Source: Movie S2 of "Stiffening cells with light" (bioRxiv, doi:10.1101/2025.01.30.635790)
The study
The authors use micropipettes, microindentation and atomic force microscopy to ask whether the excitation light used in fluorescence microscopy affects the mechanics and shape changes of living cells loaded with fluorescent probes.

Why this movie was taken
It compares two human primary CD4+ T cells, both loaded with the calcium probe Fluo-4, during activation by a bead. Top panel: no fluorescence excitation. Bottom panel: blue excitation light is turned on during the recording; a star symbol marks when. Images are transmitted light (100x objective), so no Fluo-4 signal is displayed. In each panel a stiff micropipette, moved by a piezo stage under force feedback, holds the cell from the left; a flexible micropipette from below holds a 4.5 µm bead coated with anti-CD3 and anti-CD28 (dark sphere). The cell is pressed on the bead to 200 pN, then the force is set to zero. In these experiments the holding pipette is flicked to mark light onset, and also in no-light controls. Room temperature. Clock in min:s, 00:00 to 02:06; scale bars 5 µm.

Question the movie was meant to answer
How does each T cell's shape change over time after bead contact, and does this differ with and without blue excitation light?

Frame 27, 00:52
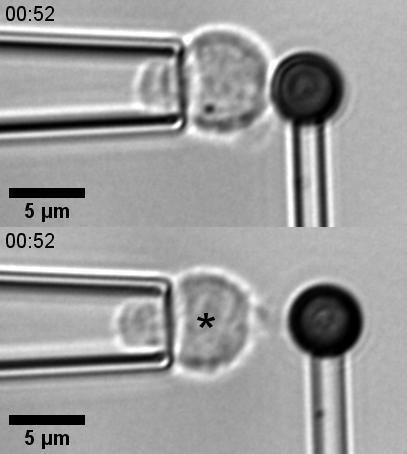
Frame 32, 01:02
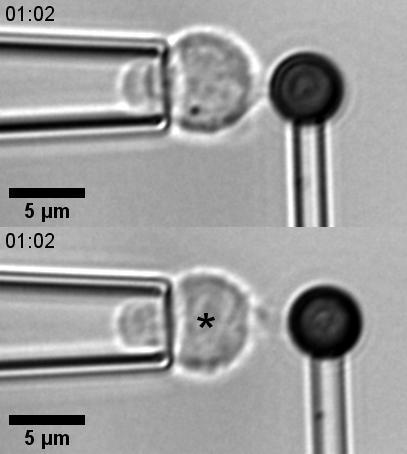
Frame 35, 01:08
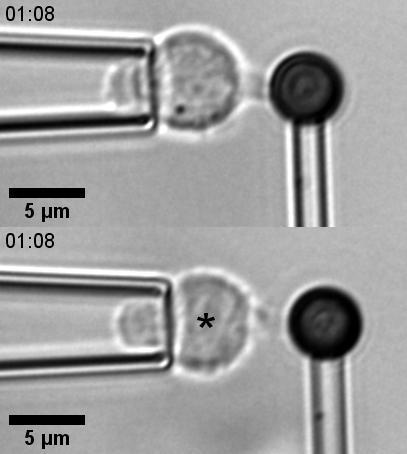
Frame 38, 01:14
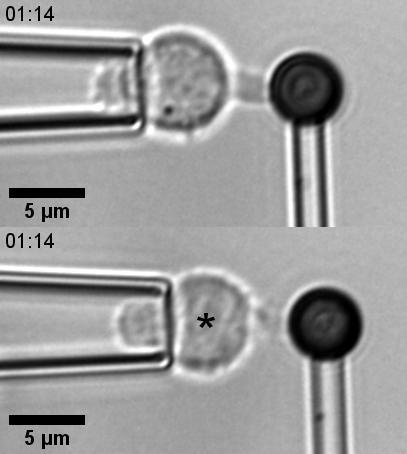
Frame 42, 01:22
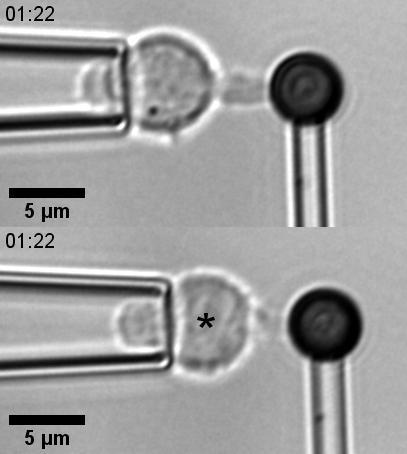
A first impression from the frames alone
Protrusion growth and cell movement stop within about 2 s of light onset, and the bead shows this is not a feedback failure. Seen: the lower cell lengthens at about 0.1 µm/s until 00:46. It then shows no measurable axial change from about 00:50 to 02:04, with neither growth, pull nor slow relaxation. If the force feedback had frozen, saturated or been paused by the pipette flick, a cell still pushing or pulling would have displaced the bead along the axis, and the bead stays put. The arrest is therefore in the cell. Inference: a stop this fast, without recoil, fits a locked or energy-starved actin network better than depolymerisation or slow loss of receptor signalling. The upper cell pauses for only several seconds and at about twice the length. Limits: there is one cell per condition, and the flick coincides with light onset.

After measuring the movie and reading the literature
Blue light freezes a dye-loaded T cell's protrusion
In the one lit cell of this movie, an arm growing toward an activating bead stopped within about 2-4 seconds of blue light and then kept its length for 72 seconds; the source paper already reports and plots this, and why the cell stops is not tested here.

A T cell touching an antibody-coated bead normally pushes out a thick protrusion and later retracts it. The one unlit cell does so: its protrusion reaches 5.65 µm and shortens to 2.17 µm. The one lit cell grows at 0.10-0.11 µm/s until blue light comes on; the star appears at 00:48. Over the next 72 s its length changes by -0.0002 µm/s with 5 nm scatter. The observation is confirmed in 1 of 1 lit cell. The stop takes about 2-4 s; a fit gives 1.15 s, but 2-s sampling allows 0.1-2.05 s.

The bead argument holds along the pull axis: bead and pipette are both still, the bead to 8 nm, a few piconewtons for the stated pipette stiffness (inference). The bead does drift about 0.4 µm sideways. Frames are not repeated.

This is not new. It is Section 2.2 and Figure 2 of the source paper, which appears to plot these very cells. The paper reports 1.6±0.3 s in 16 cells at full lamp power and 4.7±1.2 s in 9 cells at 10%. The control cell was also flicked, at about 2.7 µm, and kept growing.

What stops the cell is untested here. No stiffness, ATP, ROS or actin was measured in a protruding cell. In Movie S1, one cell squashed in the dark recovers 0.9 µm in 18 s; under light its front moves at most one pixel in 46 s. Passive relaxation is therefore lost along with active growth, which favours solidification of the whole cell over a fault in actin alone. Illuminated endothelial cells, with another dye, reach the same stiffness when actin is disrupted.

Several results cut the other way. Fluo-4 T cells stiffen only 2.62-fold after 10 s of light and go on stiffening with further doses, so arrest seems to come before most of the stiffening. An antifade reagent did not protect, and Fluo-4 gave no significant stiffening in macrophages under far weaker light. My interior-texture measurement cannot tell a frozen cell from a quiet one. I put arrest of the cell by light at 97%, but whole-cell stiffening as its cause at 65%. Actin-specific locking or energy starvation remains possible.

The nearest separate paper opened describes arrest of endothelial fenestrations within seconds of illumination (PMC12781066).

One extra: in the last frame the lit cell appears to drag the bead 8.4 µm while lengthening 0.36 µm. It is a single frame, and a manipulator shift could mimic it. Overall: a correct reading of a published headline result, of low interest as a new finding.

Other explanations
1. Actin machinery locked or poisoned directly, with stiffening in parallel: about 20%. For: arrest precedes most of the stiffening; no recoil. Against: passive recovery is lost too (32); stiffening persists with actin inhibitors in BAECs (28). No recoil says little because force is clamped near zero.
2. Energy starvation/rigor as main cause: about 10%. No ATP data found; search 31 gave no relevant precedent. Onset in 1-2 s seems fast (inference).
3. Receptor or calcium signalling block: about 5%. Does not explain loss of passive recovery (32).
(These three and B together assume A.)
4. Force-feedback failure: below 2%. Bead and pipette axially still; 8 nm at 0.2-0.5 nN/µm is about 2-4 pN (23, 26). The Fig. 2 trace stays live and records the flick ring-down (29).
5. Flick: below 2%, from one control trace here plus the paper's statement (3).
6. Natural stop near 2.8 µm: below 2%, relying on the paper's 25 cells and dose effect.
7. Repeated or spliced frames: excluded (1).

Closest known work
Nearest: source preprint 10.1101/2025.01.30.635790 (opened), same movie and same result; nothing essential is left as new except the feedback check and the final-frame detail.
PMC12781066 (opened, passages): fenestrations in liver endothelial cells stop within seconds of illumination with CellMask Membrane; ROS blamed, N-acetylcysteine protects. Same: dye- and light-dependent arrest in seconds. Differs: nanopores, adherent cells, described as reversible.
PMC3091878 (opened, passages): T cell protrusion and pulling on anti-CD3 beads with Fura-2 imaging every 4 s, 200 ms exposures; protrusions grew. Differs in dye and dose.
PMC8718804 (abstract in search only): blue light alters PC3 motility.
Wäldchen 2015 'frozen cells': not opened, via source Discussion (26).

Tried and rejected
Duplicate frames/splice: rejected (1). First texture analysis (14) was faulty at long lags (search window did not follow the pipette); corrected in 23, and its contrast is then too weak to claim internal freezing. Length at frame 64 in a check was invalid (bead outside search range); redone in 23 and 33. A shaft-tilt test for bending versus shift was uninformative: shaft positions at two heights differ by only about 0.2 px between frames 63 and 64 (33). Feedback failure and flick rejected. On re-check, my probability for stiffening as the cause was lowered from 85% to 65%, since arrest outruns the published stiffening.

